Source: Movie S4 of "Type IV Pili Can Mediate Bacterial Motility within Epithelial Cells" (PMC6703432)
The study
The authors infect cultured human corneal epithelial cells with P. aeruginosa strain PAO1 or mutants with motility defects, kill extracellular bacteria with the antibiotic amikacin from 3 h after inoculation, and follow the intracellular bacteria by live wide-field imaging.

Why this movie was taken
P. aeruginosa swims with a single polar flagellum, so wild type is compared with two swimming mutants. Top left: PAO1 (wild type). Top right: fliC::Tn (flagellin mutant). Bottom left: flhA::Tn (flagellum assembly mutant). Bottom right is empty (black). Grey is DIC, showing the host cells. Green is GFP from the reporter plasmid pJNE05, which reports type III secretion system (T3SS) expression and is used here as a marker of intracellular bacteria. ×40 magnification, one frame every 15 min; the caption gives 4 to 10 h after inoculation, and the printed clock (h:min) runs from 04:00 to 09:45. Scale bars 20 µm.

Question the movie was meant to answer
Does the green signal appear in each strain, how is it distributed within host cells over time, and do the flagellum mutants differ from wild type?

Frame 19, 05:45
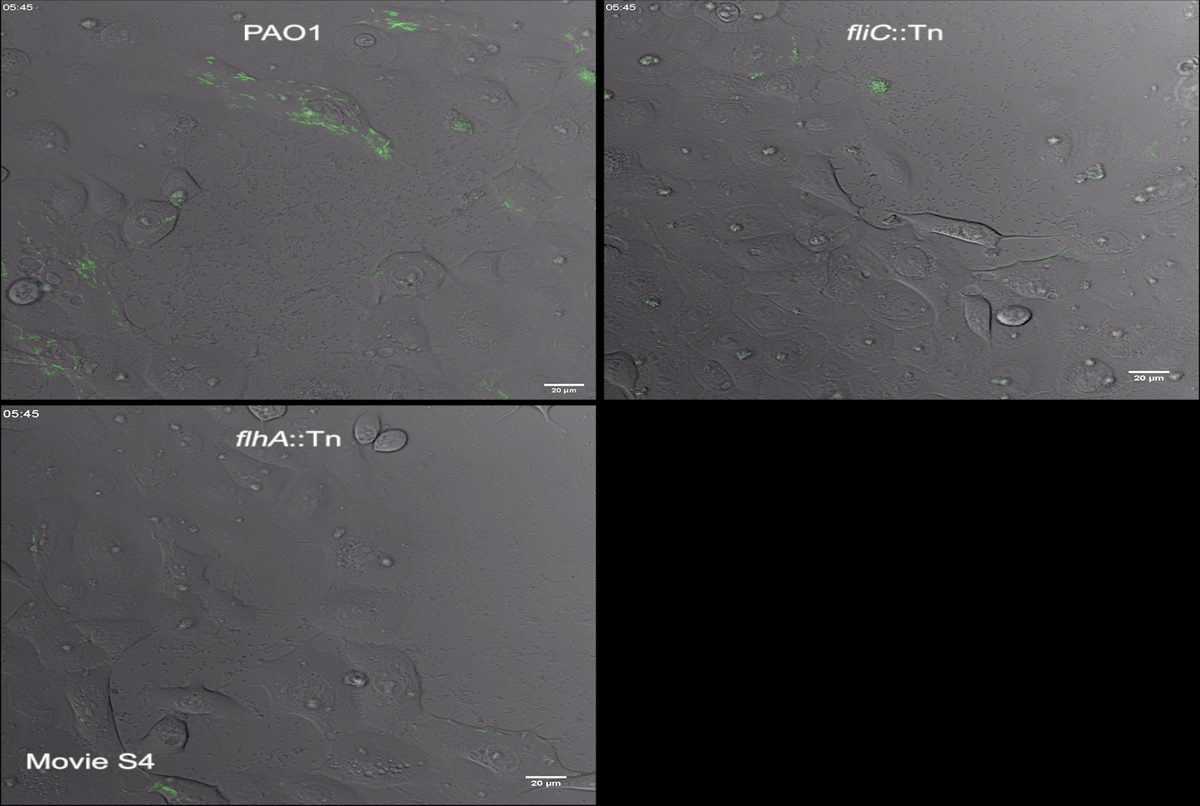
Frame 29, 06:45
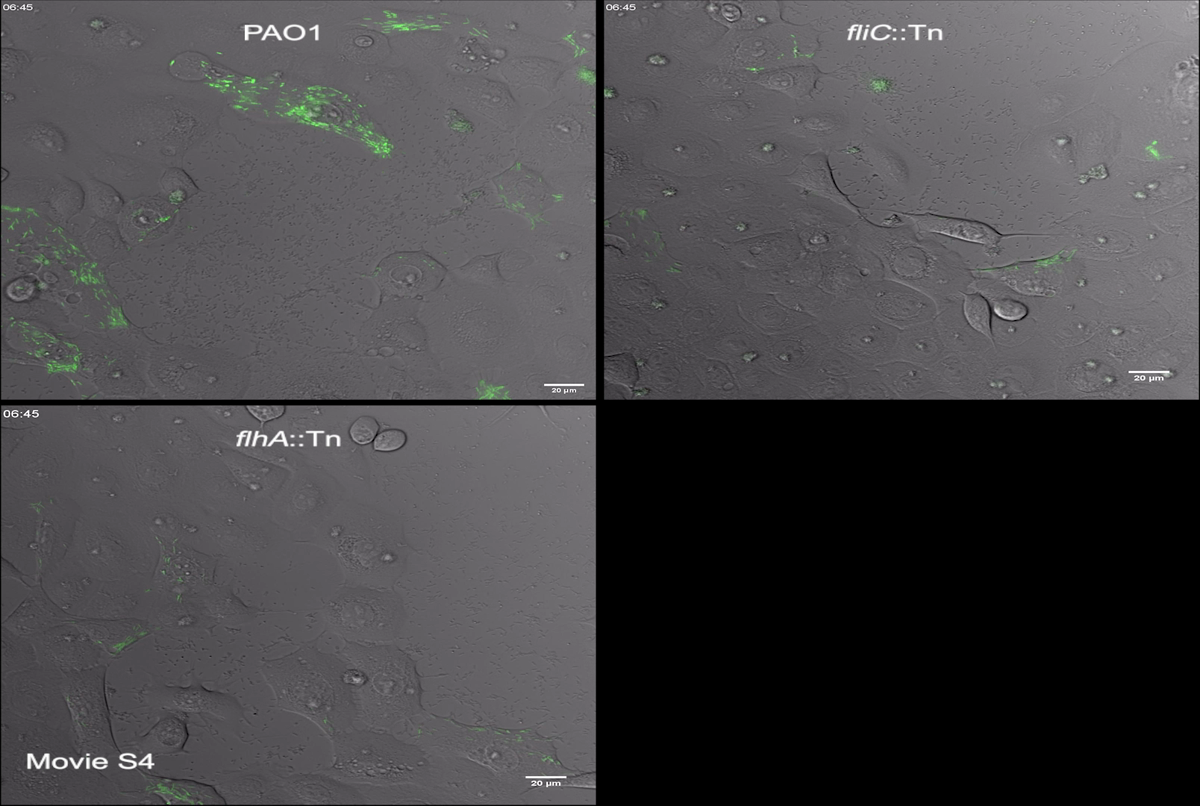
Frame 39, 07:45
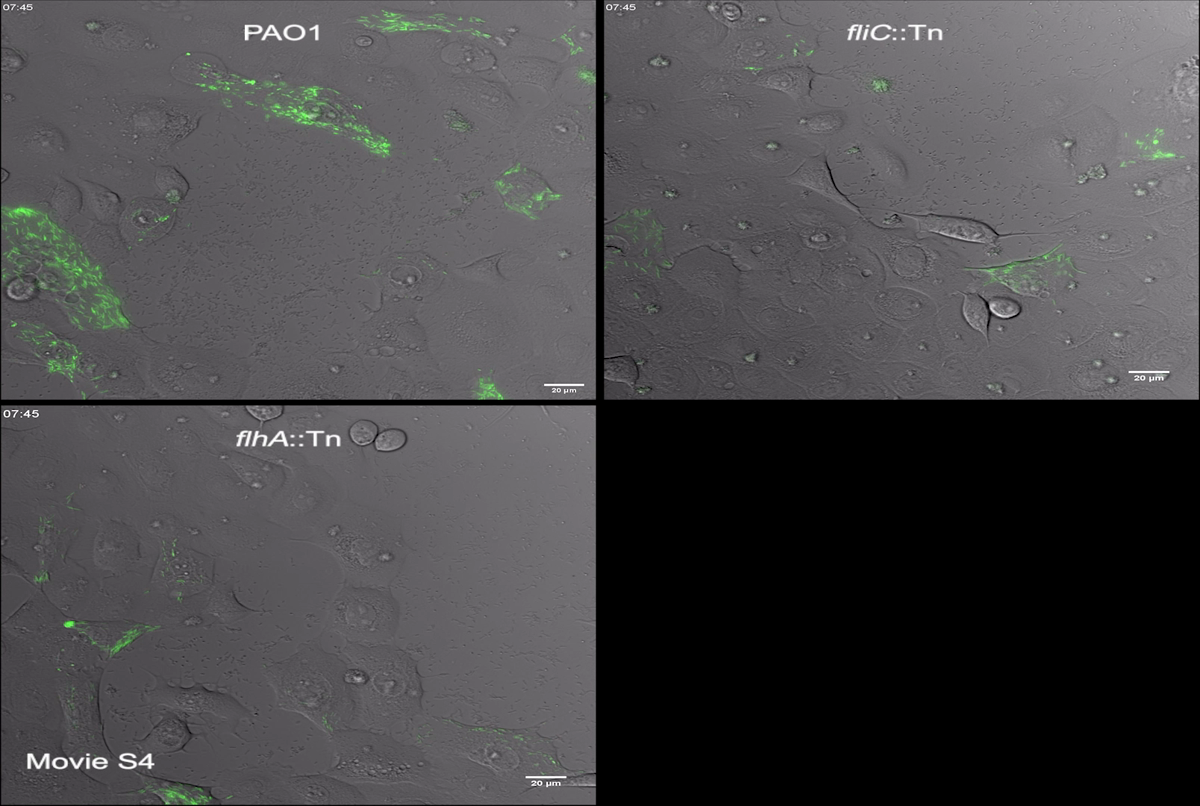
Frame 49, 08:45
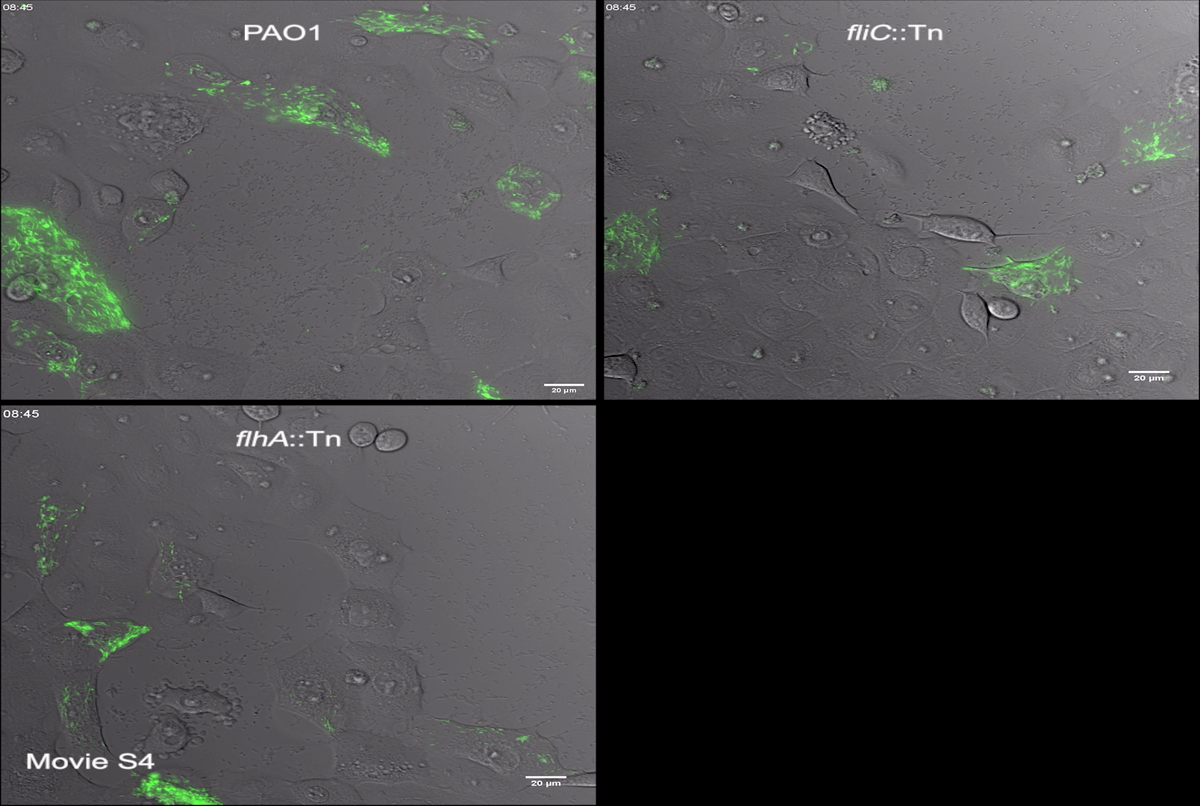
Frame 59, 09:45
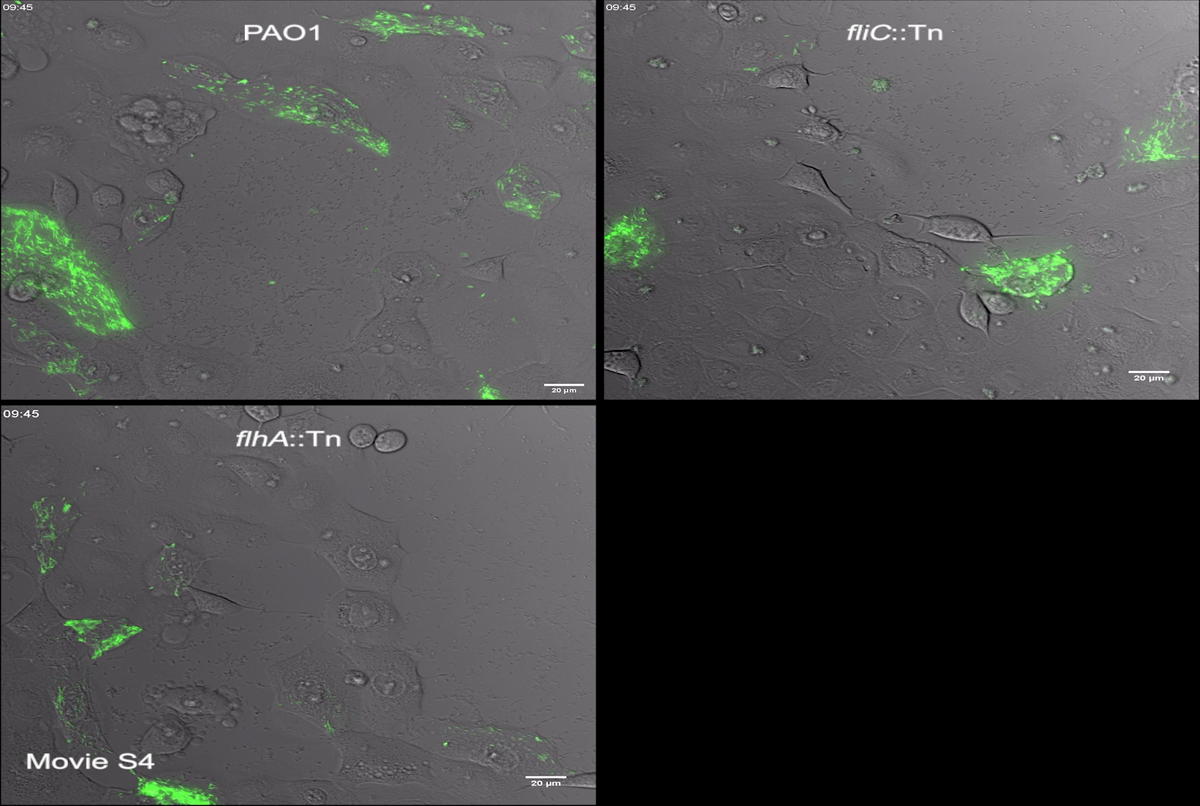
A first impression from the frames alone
Neighbouring wild-type infections diverge: one host stalls and dims while the other fills. Seen: both hosts show scattered GFP rods by about 06:00, and at 06:15-06:45 the smaller cell is at least as densely marked for its size. The broad cell then becomes nearly continuous with GFP, while the smaller cell stops gaining and looks sparser and dimmer by 09:15-09:45, though it remains visible in DIC. The notes attribute plateaus to crowding, but this host stalls well below the density its neighbour reaches. Inference: hosts may differ in permissiveness (cytosolic defence, autophagy, nutrients, amikacin entry through a damaged membrane), or the bacteria may switch T3SS down. Leaky hosts admitting amikacin would explain an early stop.

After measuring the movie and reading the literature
Infected neighbours stop gaining bacteria at different loads
In one pair of neighbouring infected cells the bacterial signal first grew at about the same rate, but one cell swelled and its nucleus turned sharp and its bacteria then slowed and stopped rearranging while the neighbour's went on to fill it; early death of that host with entry of the antibiotic is the likeliest, untested, reason.

What could not be tested comes first: the movie has no permeability dye, no amikacin-free control and no constitutive marker, so the cause given below is inference.

The divergence itself is real, in the one pair described. At 06:00 both hosts gain green at about the same rate (1.7 and 1.6 doublings per hour; 2.0 and 1.9 on a second measure), and the smaller host is the denser for its size (8.5% against 5%). At 07:00 the rates are 0.4 against 2.1, or 0.8 against 2.1 on the second measure. The small host ends 17% green, the broad one 80%. The stall is therefore solid but may be gradual, and the dimming is only 6-13%, which bleaching could give. Drift, focus and clipping do not explain the stall.

In DIC the small host swells clearly at 06:00, after a hint at 05:15, and its nucleoli are sharp by 06:15. Its rods then stop rearranging; those of the broad host move on until about 08:30. Across 11 hosts in S4, S1 and S2, all 8 that stopped gaining had a frozen late pattern, and the 2 fliC hosts still gaining did not; 1, the top host in S4, has a fixed pattern while still gaining. Swelling alone is a poor death marker: an S2 host bears blebs while growing about 2 doublings per hour, and the packed S1 host also blebs while gaining, whereas 3 arrested hosts show no clear blister. The broad host slows before it bulges, so crowding matters there.

Arrest in part-filled hosts was measured in 2 of 4 other movies (S1, S2), and a packed host beside a sparse one is clear in 1 (S1).

The likeliest reading, about 65%, is that hosts leak at different times and amikacin then stops the bacteria. Restriction by a still-intact host is the main rival, about 22%, with a Salmonella precedent (PMC5097160). The first reader listed both; its leaky-host guess fits best, and the reporter-shutdown guess has little support.

The source paper states that PI-positive and viable infected hosts coexist at 9 h, and Fig 1C shows a filled viable host beside a PI-positive one with fewer rods; Figs 2, S1, S2 and S3 add nothing on this point. The same laboratory later published that host death limits intracellular replication, with PI entry coinciding with loss of movement and growth for the effector-null mutant (PMC8853526). Only the growth figures for this pair are new. The finding is sound, but ordinary and already explained.

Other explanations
(1) Host restriction before lysis (caspase, GBP, autophagy) or nutrient limits in a small host: about 22%. For: gentle stall on the rectangle measure; blebs elsewhere do not stop growth at once; Salmonella precedent PMC5097160. Against: rods freeze in place as well as ceasing to grow. Not tested: defence markers. (2) Reporter switched down while bacteria multiply: about 5%. Against: rod number, occupied area and positions stay constant; no constitutive marker. (3) Crowding: about 3% for the small host, which stalls at 17-18% area; likely contributes in the broad host. (4) Drift, focus, display or bleaching as the whole cause: about 5%; controls in checks speak against it for the stall, but bleaching may explain the 6-13% dimming.

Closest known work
Nearest: PMC8853526 (opened): same laboratory, cells, reporter and continued amikacin. Fig 1 is titled 'Host cell death limits bacterial intracellular replication'; for effector-null PAO1, PI staining 'corresponded in time with loss of bacterial motility and replication'; survival depends on an intact host membrane, otherwise amikacin kills; death of wild-type-invaded hosts varies from cell to cell (median 9.5 h, IQR given as 1.3 h). Same: stop of movement and growth, proposed cause. Differs: that coupling is stated for the effector-null mutant and with PI; here one wild-type pair without PI, and an earlier (about 06:00) change. PMC10597407 (opened): caspase-4-dependent death limits intracellular accumulation. PMC5097160 (opened): cytosolic Salmonella growth arrest in some hosts before death. Abstract or opening only: PMC5930308, PMC9765609, PMC11838505. Left as new: only the per-host growth numbers for this pair.

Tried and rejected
Drift, focus, clipping, repeated frames as the cause of the stall: rejected. Slower growth from the start: rejected, rates equal at 06:00 on both measures. My earlier idea that a blister marks host death: weakened, since S2 and S1 hosts bleb while still gaining. Pattern freezing as a clean death marker: weakened by the S4 top host, static debris (0.95+) and crowding. Debris as bleaching reference: inconsistent. Automatic segmentation did not return the small host, so hand regions were used.

